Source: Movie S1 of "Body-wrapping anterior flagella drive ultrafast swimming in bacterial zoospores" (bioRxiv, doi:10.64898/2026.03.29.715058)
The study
The authors use high-speed light microscopy to measure how these flagellated, roughly spherical spores, about 1 µm across, move. The spores form inside terminal sporangia, which open after contact with water.

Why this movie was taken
It looks at zoospores at the sporangium, before the tracking of free cells. It is label-free dark-field microscopy: cells and debris scatter light and look bright on black, and no fluorescent marker is used. The strain is not stated for this movie (presumably wild type). In the methods, spore release is induced with 25 mM NH4HCO3. The file has one panel and opens with a "Real time" title card. A blue box in the first part marks a region that is magnified and played in slow motion in the second part, where an arrowhead marks the zoospore to follow. A clock is printed at top left (it reads 1.19 in the last frame; no unit is printed, probably seconds). The frame interval is not stated for this movie. The scale bar in the magnified part is 5 µm.

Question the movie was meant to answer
How do zoospores behave at and around the sporangium, and does their movement change over time?

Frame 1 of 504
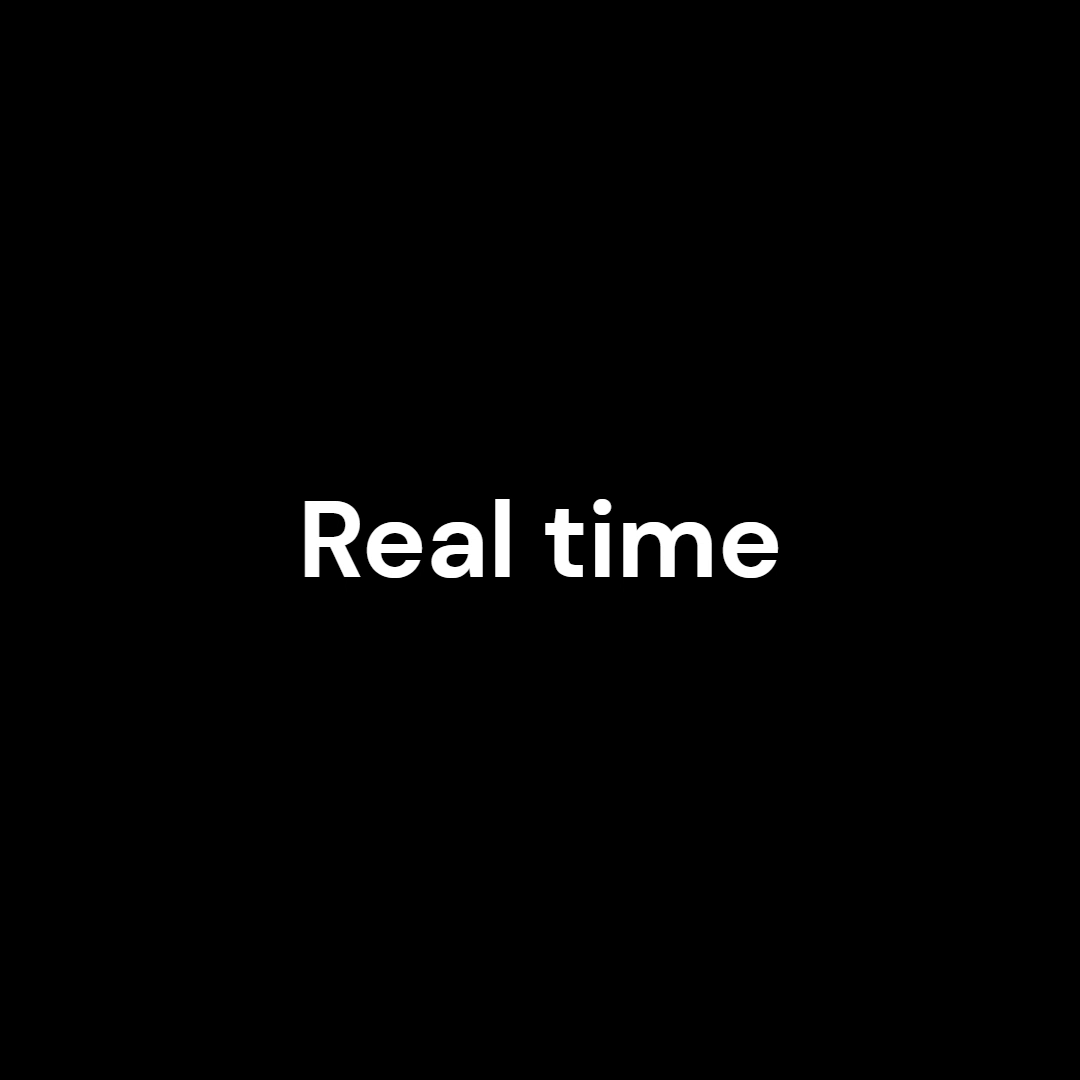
Actinoplanes missouriensis is a soil bacterium that grows as branching filaments and packs its dormant spores into terminal sporangia, each enclosed by a membrane. Earlier work shows that a sporangium holds up to a few hundred spores. When water arrives, here with NH4HCO3 as the inducer, the sporangium opens and the spores wake into zoospores. Rotary motors powered by ion flow across the cell membrane turn their flagella and push each roughly 1 µm cell through the liquid. At that size viscosity dominates, so a cell stops almost at once when thrust ends, and sustained directed travel beyond Brownian jiggling, with no flow carrying it, implies working motors. Swimming lets an otherwise immobile mycelium disperse its offspring; in other work, zoospores follow chemical cues, then stop and germinate.

The movie asks whether zoospores at the sporangium are already swimming, held in place or leaving, and whether one cell changes its movement over time. A cell could switch because its motors start up, because it comes free of the sporangium or its neighbours, or because it meets a surface; telling these apart needs the slow-motion view.

This opening frame is only the "Real time" title card, so the state of the sporangium and its spores cannot yet be judged.

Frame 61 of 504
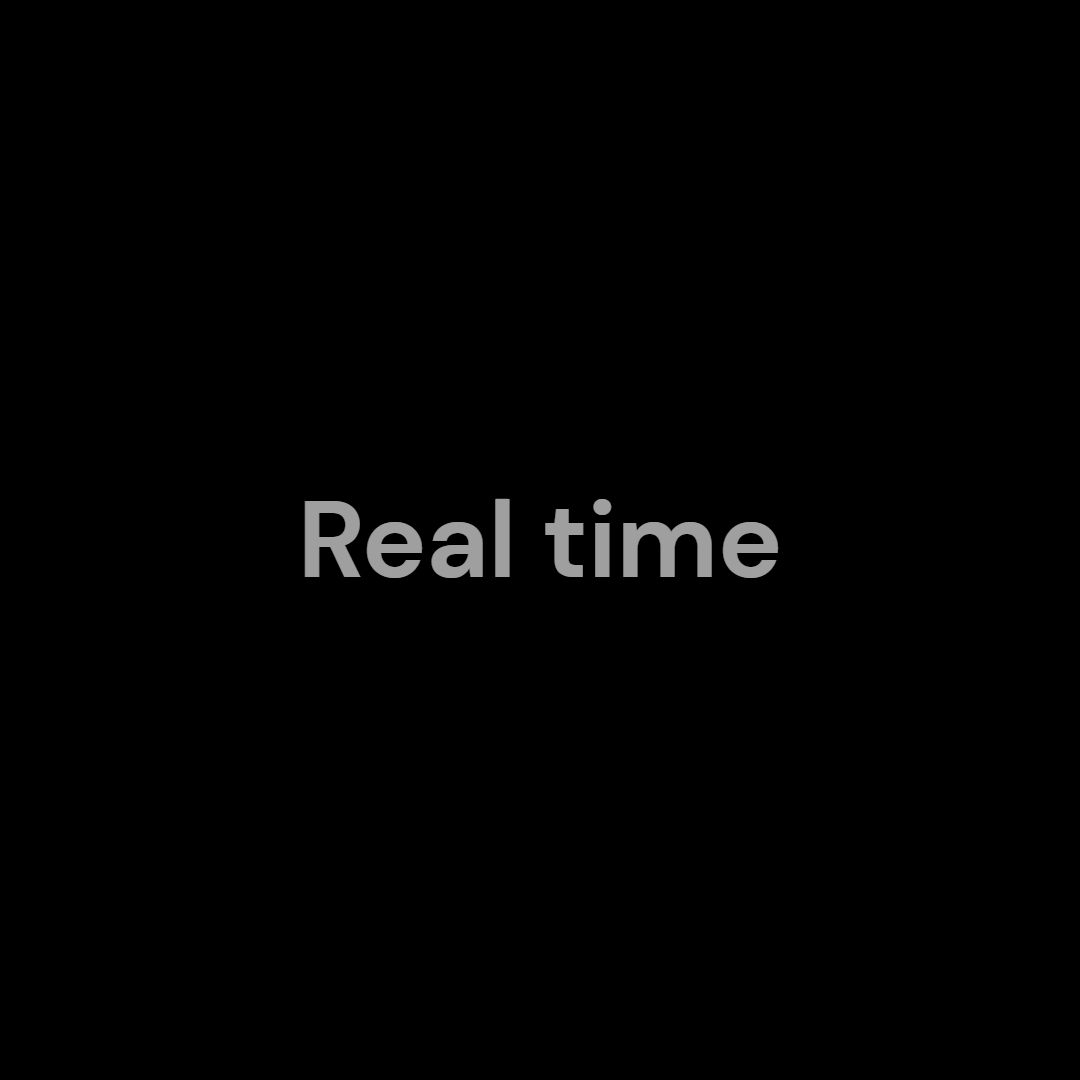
The zoospores and their sporangium are still out of view: only the title card is shown, now fading out, so this interval says nothing about whether the sporangium has opened or any motor is turning. These 60 frames are not experimental time either, and should not be counted as a quiet period before the spores begin to move.

The card does matter for reading what follows. Because the first sequence plays at true speed, a cell's displacement there can be taken as its real pace. Flagellar motors in other bacteria turn a hundred or more times a second, so any rapid wobble or rotation of a zoospore body would probably blur at this speed, while the difference between a cell held at the sporangium and one travelling away should still show.

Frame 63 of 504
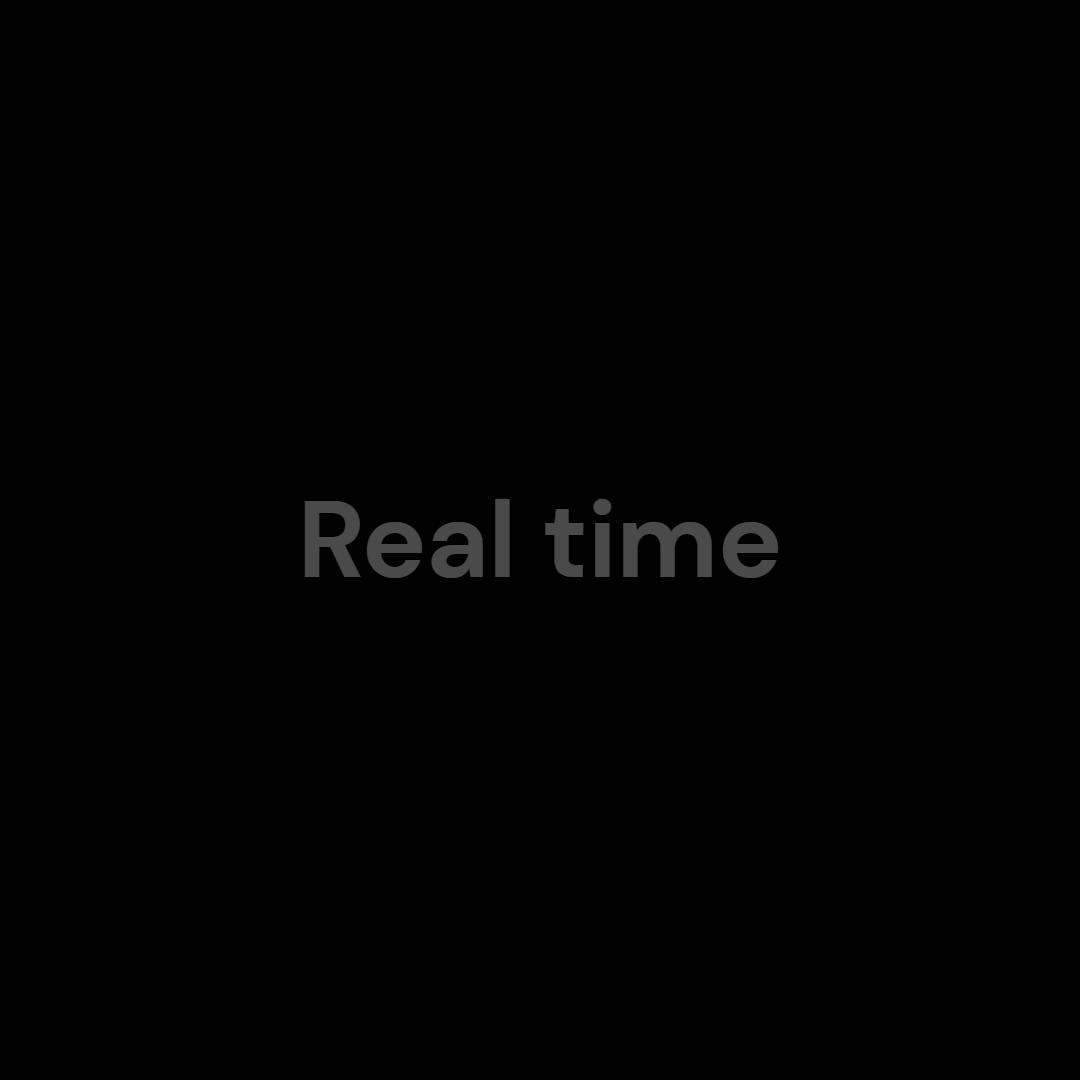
The zoospores and sporangium have still not appeared; these two frames only carry the title card further into its fade, so they add no evidence about sporangium opening or motor activity.

When the first cells do come into view, their state will reflect events that happened before recording. In other work, sporangia take minutes to tens of minutes after wetting to open and release swimming spores, whereas the printed clock suggests this recording spans only seconds. The movie will therefore probably catch one brief stage of release rather than the whole awakening from dormancy, and a cell already moving in the first image could have started its motors well before the clock began.

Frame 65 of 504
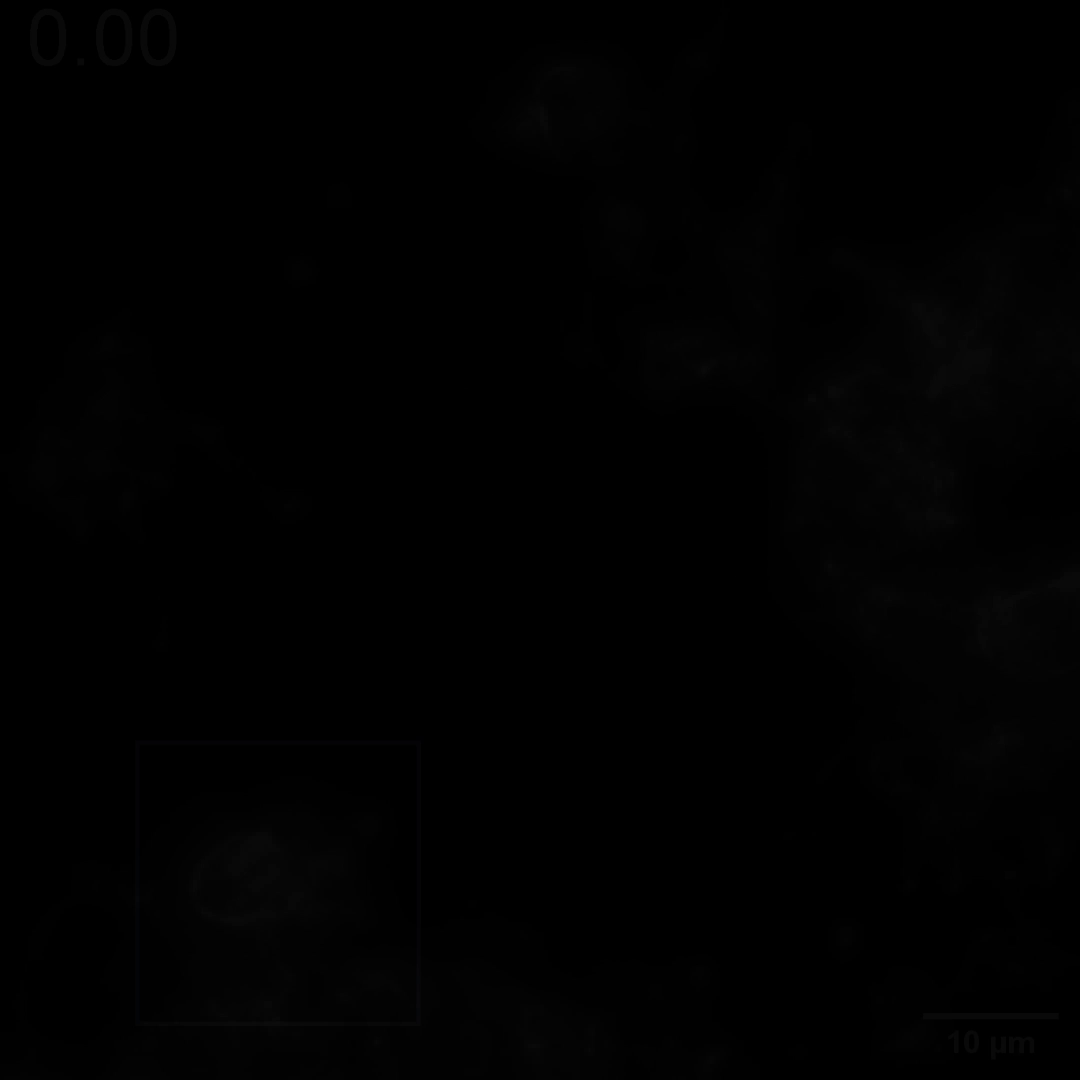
The boxed sporangium comes into view as a body roughly 10 µm across, lying against a larger mass that is probably mycelium and other sporangia. One side has a curved rim that scatters light strongly, probably the sporangium membrane or envelope. The other side is diffuse, which could mean the envelope has opened there, or only that this part is out of focus. Individual spores cannot be resolved inside it, since the video is still fading in and the dimness is not biological.

A few isolated round bodies, near spore size once glare is allowed for, lie in the open liquid away from the clumps. They may be zoospores already released, which would mean some sporangia opened before the clock's zero, but debris would look the same. This is the first experimental image, so no cell can yet be called swimming, tethered or still. Displacement in the coming frames will separate these.

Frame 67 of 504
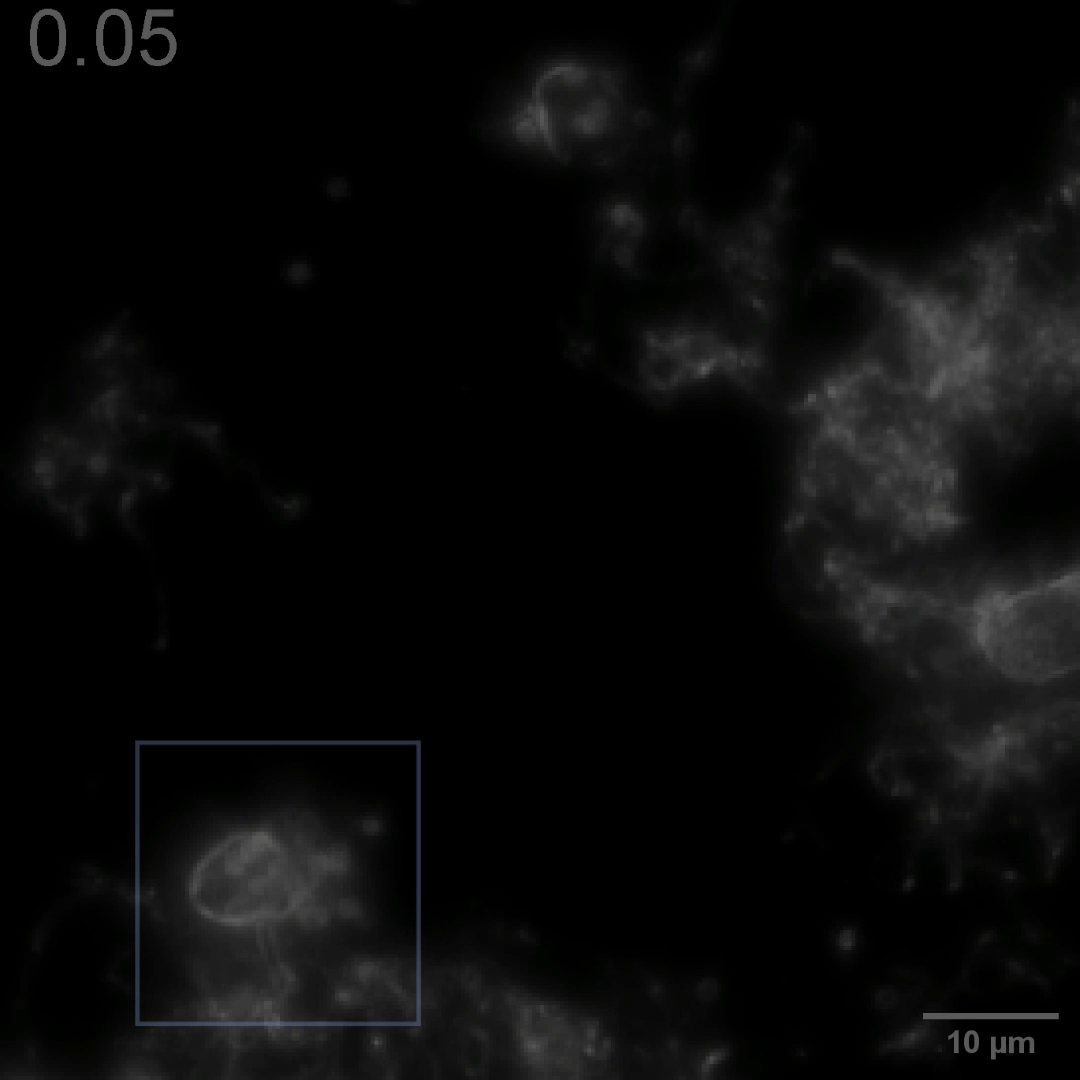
The boxed sporangium now looks like a partly opened case with its contents gathered at one side. A continuous curved rim, probably the sporangium membrane, encloses an oval about 8 µm long. On the side facing away from the intact rim the outline gives way to a granular cluster with a spore-sized body at its outer edge. That would fit spores leaving through a breach and lingering at the opening, though hyphae or debris behind it could look similar. Two other rimmed bodies, one of them with large dark spaces inside, are probably further sporangia.

Nothing clearly changes place over these 0.05 clock units; the brightening is the video's fade-in. If the clock is in seconds, a zoospore swimming at 50 µm/s would have moved about 2.5 µm, yet the isolated round bodies and the one beside the sporangium stay put. They are therefore not swimming fast across the view now, but so short a window cannot separate stuck, tethered and dormant cells from debris.

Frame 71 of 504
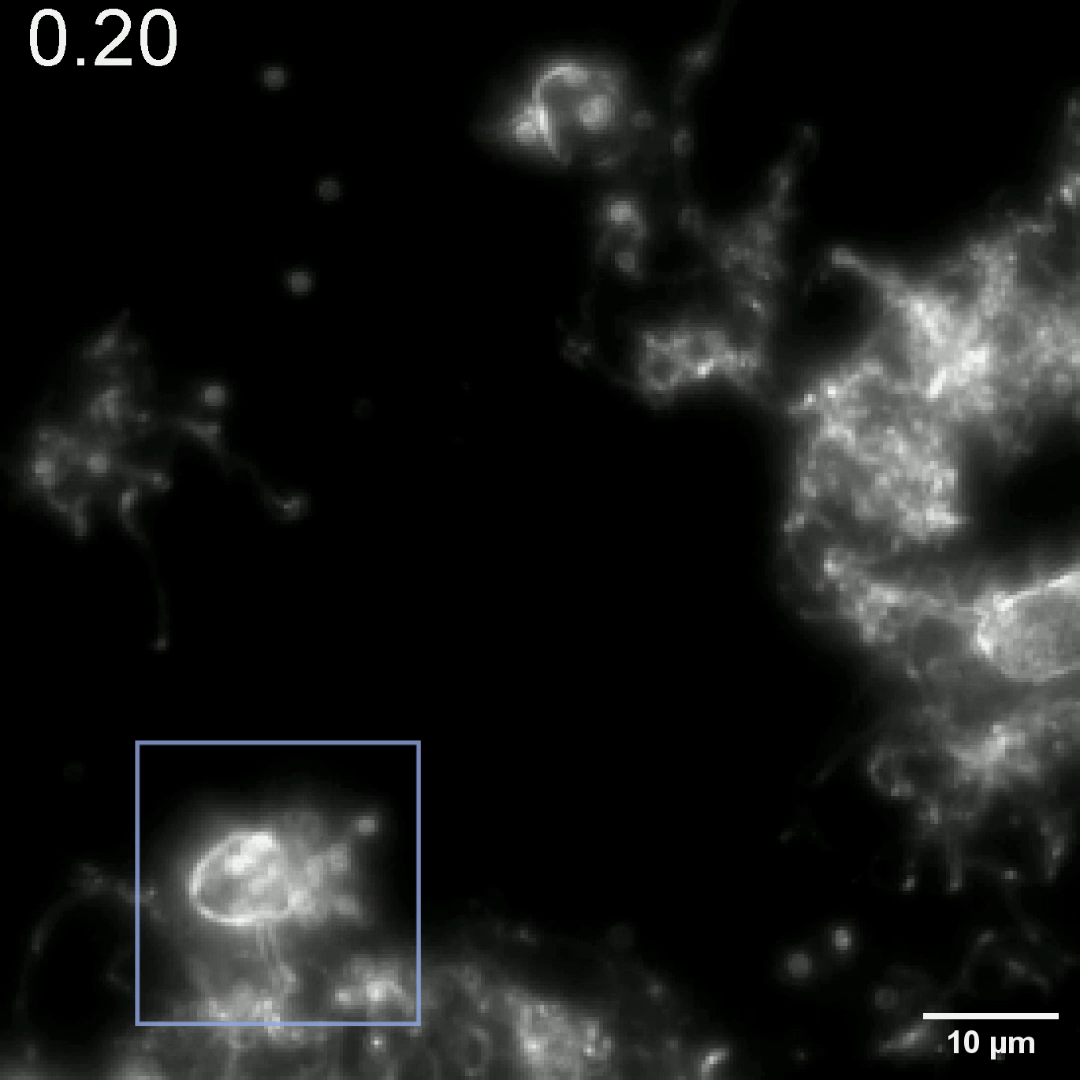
At least one zoospore is already out of its sporangium and swimming with working flagellar motors. A round cell enters the open liquid and covers about 4 µm per 0.05 clock step, on a gently bending path. If the clock is in seconds, which fits real-time playback, that is roughly 80 µm/s. Flow cannot explain it, because two round bodies nearby shift well under 1 µm over the whole interval, about what Brownian motion would give a sphere this size. Those two may be zoospores with idle motors, dormant spores or debris.

A second cell appears beside the small clump, moves about 2 µm one way, then turns by roughly 120° and moves about as far again. It is probably an active zoospore turning sharply or deflected by the clump. Another spore-sized body appears near the lower mass, but it could have swum in or risen into focus.

The boxed sporangium keeps its rim, and the spore-sized body at its edge moves less than 0.5 µm, so no departure is visible there yet.

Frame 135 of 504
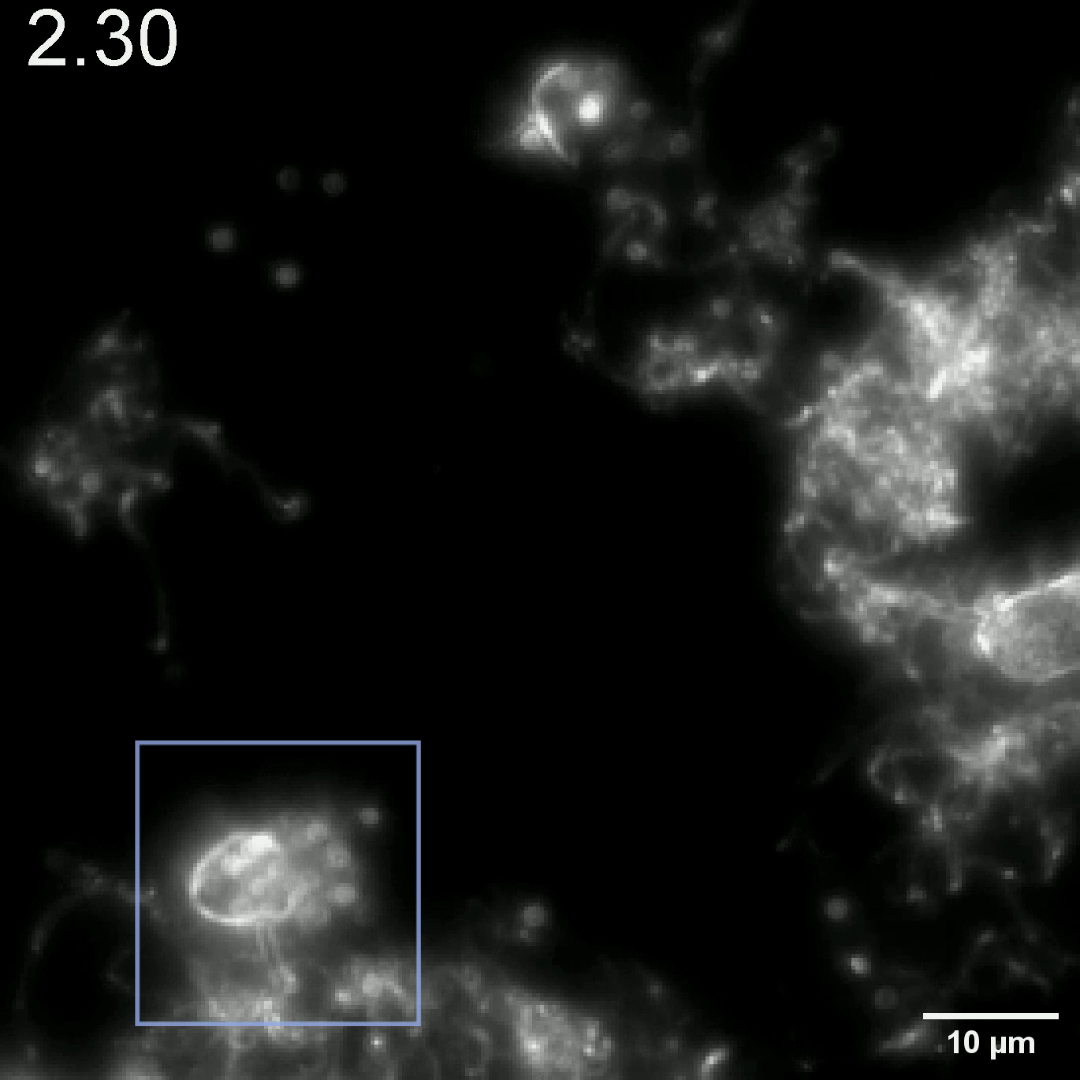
The boxed sporangium is holding its spores loosely at the opening while swimmers pass through the liquid around it. The granular cluster outside the rim now resolves into several round, spore-sized bodies that shift relative to one another, which favours spores over the hyphae or debris considered earlier. The outermost one stays within about 1 µm for 2.1 clock units, and no spore can be traced leaving. The spores are probably held by residual matrix or by neighbours; their shifting could be thermal motion or the pull of turning flagella, and these views cannot separate the two. The rim and the material inside it barely change.

In the open liquid, single round cells appear in different places and are soon gone, as expected of fast zoospores crossing the focal plane. The two idle bodies drift only about 0.5–1 µm, within Brownian range, so there is still no strong flow. Active and inactive cells therefore coexist. The frame count fits a clock in seconds at ordinary video rate, supporting the 80 µm/s estimate.

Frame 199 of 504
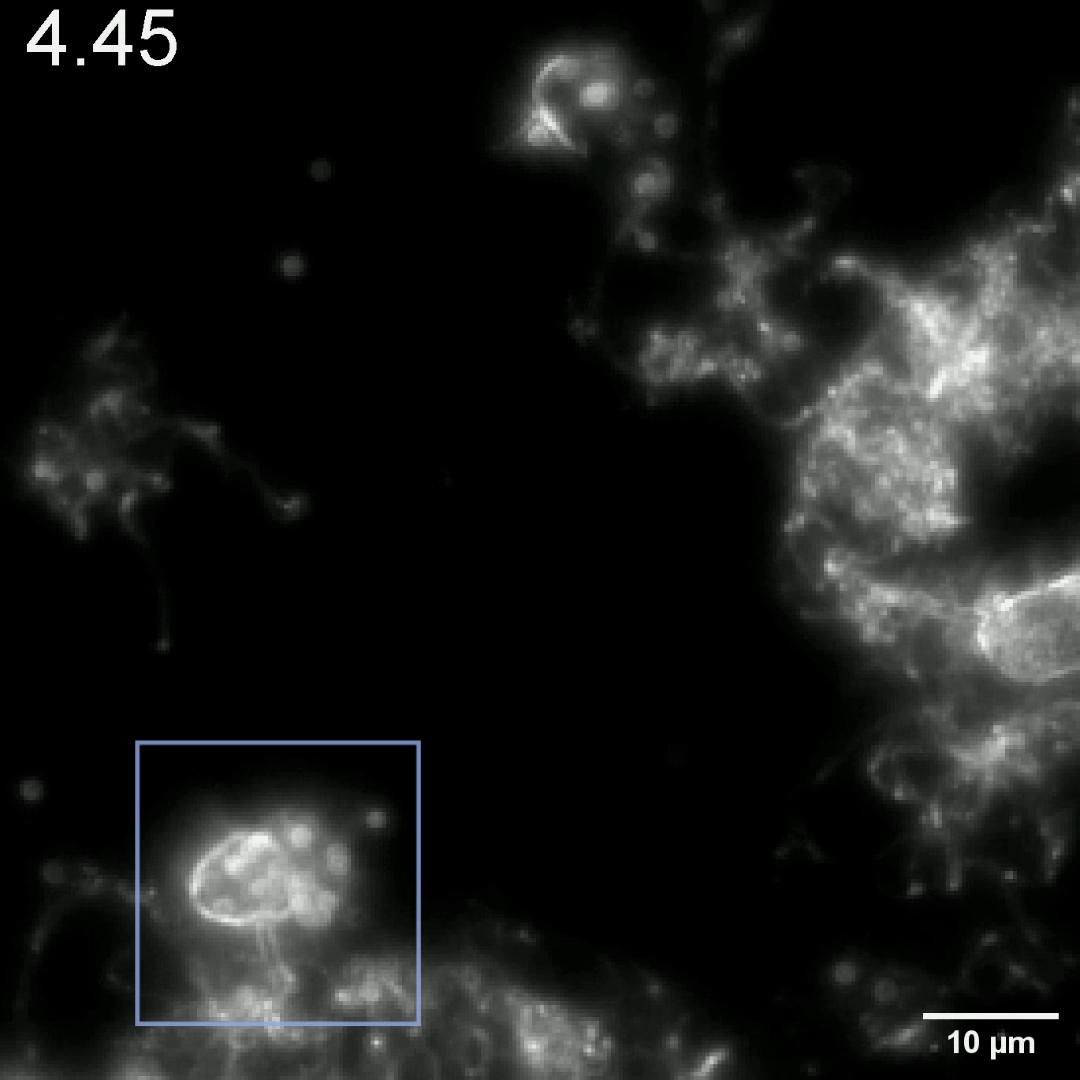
The boxed sporangium is still retaining its spores, loosely enough for them to rearrange. The round bodies outside the intact rim change their spacing, but the cluster remains about as full and no cell can be followed out of it. The outermost one stays within about 1 µm, so it has now been held there for over 4 clock units, probably by residual matrix or adhesion. Free swimmers meanwhile keep flashing through the open liquid, too briefly to trace to any sporangium.

The clearest change is in the loose filaments beside the upper sporangium. Their tuft bends and shifts by 2–3 µm, mostly after 3.4, and nearby spore-sized bodies also shift, while the dense mass alongside stays put. Trapped zoospores with turning flagella could be tugging it, but thermal flexing or local currents could do the same. The two idle bodies shift only about 1–1.5 µm, still within Brownian range, which argues against strong flow through the open liquid.

